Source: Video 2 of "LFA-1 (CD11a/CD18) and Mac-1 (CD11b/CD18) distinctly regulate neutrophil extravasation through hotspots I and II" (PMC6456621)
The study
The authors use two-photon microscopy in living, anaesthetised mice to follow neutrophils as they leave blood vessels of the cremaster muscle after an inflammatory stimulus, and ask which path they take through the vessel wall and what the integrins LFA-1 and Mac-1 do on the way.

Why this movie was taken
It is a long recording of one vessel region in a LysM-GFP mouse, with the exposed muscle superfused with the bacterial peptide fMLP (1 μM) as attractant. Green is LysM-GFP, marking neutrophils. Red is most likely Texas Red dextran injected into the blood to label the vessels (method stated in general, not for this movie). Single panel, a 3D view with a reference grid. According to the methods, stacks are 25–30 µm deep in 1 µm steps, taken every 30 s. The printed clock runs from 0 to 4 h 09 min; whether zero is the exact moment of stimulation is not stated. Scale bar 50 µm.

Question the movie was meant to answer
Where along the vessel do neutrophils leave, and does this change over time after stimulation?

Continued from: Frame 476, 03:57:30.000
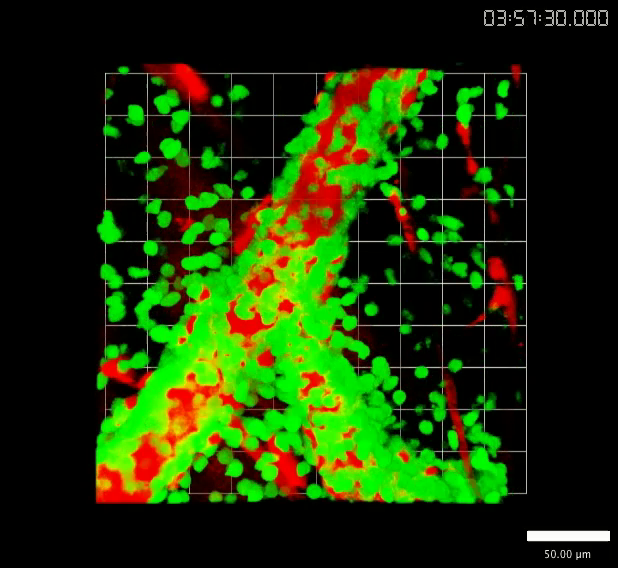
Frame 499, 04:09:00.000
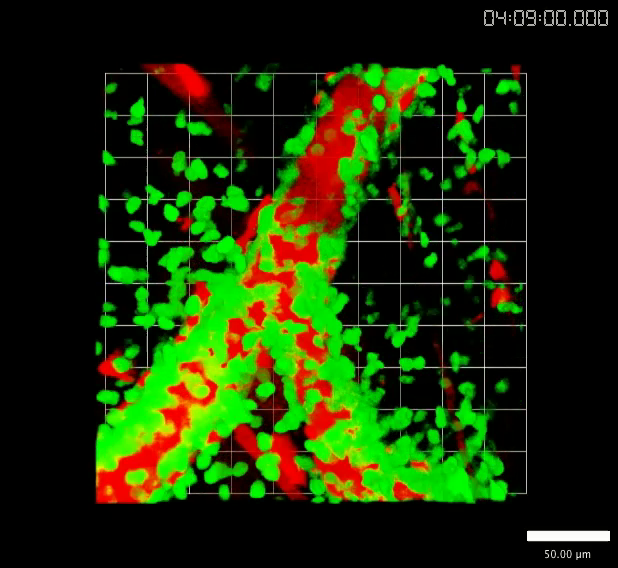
Neutrophil adhesion now retreats from the upper trunk while exit probably continues lower down. From about 3:59 the sheet covering the upper trunk breaks up, and by 4:03 its near face is largely bare plasma, with neutrophils kept mainly along the edges. No matching burst appears in the tissue beside it, so detachment or crawling away seems likelier than mass crossing, though a small depth shift could hide some. The lining at the fork and branch also becomes patchier but stays dense.

Below the perivascular body, neutrophils crowd against the trunk's outer wall from about 4:05 and merge with the wall layer by 4:09, supporting continued exit there. Tissue haze fades without a new large plume, so ongoing exit need not cause visible leakage.

Many tissue neutrophils become angular or elongated again, which weakens my suggestion of lasting desensitization or tissue decline. Over four hours, single exits at a few reused stretches of both branch walls, with brief exit from the trunk, have given way to broad fronts along branch and trunk.

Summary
This inflamed venule recruits neutrophils from blood into muscle. In such venules generally, selectins support rolling, fMLP signalling activates LFA-1 and Mac-1, and cells arrest, crawl and cross the endothelium, then the pericyte and basement membrane layer. Here only LysM-GFP neutrophils and plasma dextran are visible.

At clock zero dozens of neutrophils already lie along the wall, with very few outside. One probably emerges beside the fork at 20–27 min. From 32 to 53 min several leave the branch before its bend, drawn into strands with thin tails that release last. A trunk row releases cells at 1:00–1:06. After a lull, the bend's inner side releases at least six in turn at 1:47–2:06, and the wall facing the trunk releases others. By 2:54 several project together, and by 3:10–3:21 a broad front leaves. From about 3:04 neutrophils also spread from the trunk around a perivascular body. At 4:09 they crowd the lower trunk, fork, branch and muscle, while the upper trunk is sparser. Plasma escapes in episodes.

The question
Neutrophils leave unevenly, through a few wall stretches that are reused, pause and later broaden. The branch before its bend is used on its inner side (32–53 min, again 1:47–2:54) and on the side facing the trunk (42–46 min, 1:10–1:13, 1:45–2:45). The trunk contributes at 1:00–1:06 and strongly after 3:04. Repeated exit through one stretch fits the hotspots described in other work, where neutrophils use pericyte gaps aligned with thin basement membrane (PMC6530229).

Field and depth resets (30:30, 39:30, 1:39:30, 2:54:30) break tracking, and some tissue cells may come from elsewhere. Unlabelled junctions, pericytes and integrins leave the exact route through the wall, and the roles of LFA-1 and Mac-1, untested.

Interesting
Dense adhesion did not predict exit. The lower-trunk row away from the branch persisted from 1:39 to 2:54 with few cells outside, while the branch released many. A second barrier, pericytes or basement membrane, may limit exit there. Moderately sure of the mismatch, unsure of the cause; label both layers and track single cells.

Plasma escaped at the exit walls, first as single-frame puffs beside the inner clump (1:53:00, 2:05:30, 2:14:00), then as plumes (2:27, 2:34, 2:50–2:54, 3:09, 3:19, 3:26, 3:33). Other work finds leakage largely uncoupled from crossing, with a RhoA-driven actin ring sealing the pore (PMC4737874). Here, that seal may fail briefly as traffic grows. Fairly sure of the timing, unsure of the cause: most exits showed no puff. Test with constant dextran infusion, labelled VE-cadherin and neutrophil depletion.

One neutrophil stayed tied to the wall for over six minutes, its tail about 25 µm long, while others let go within a few minutes. Slow integrin closure at the rear is a candidate; test with integrin reporters.

The later trunk exit formed around a dextran-positive body, probably a perivascular macrophage. In TNF-inflamed cremaster, however, about 70% of exit hotspots lay near mast cells and fewer than 20% near macrophages (PMC9672103), so this may be chance. Label both cell types and compare exits near and far from each.

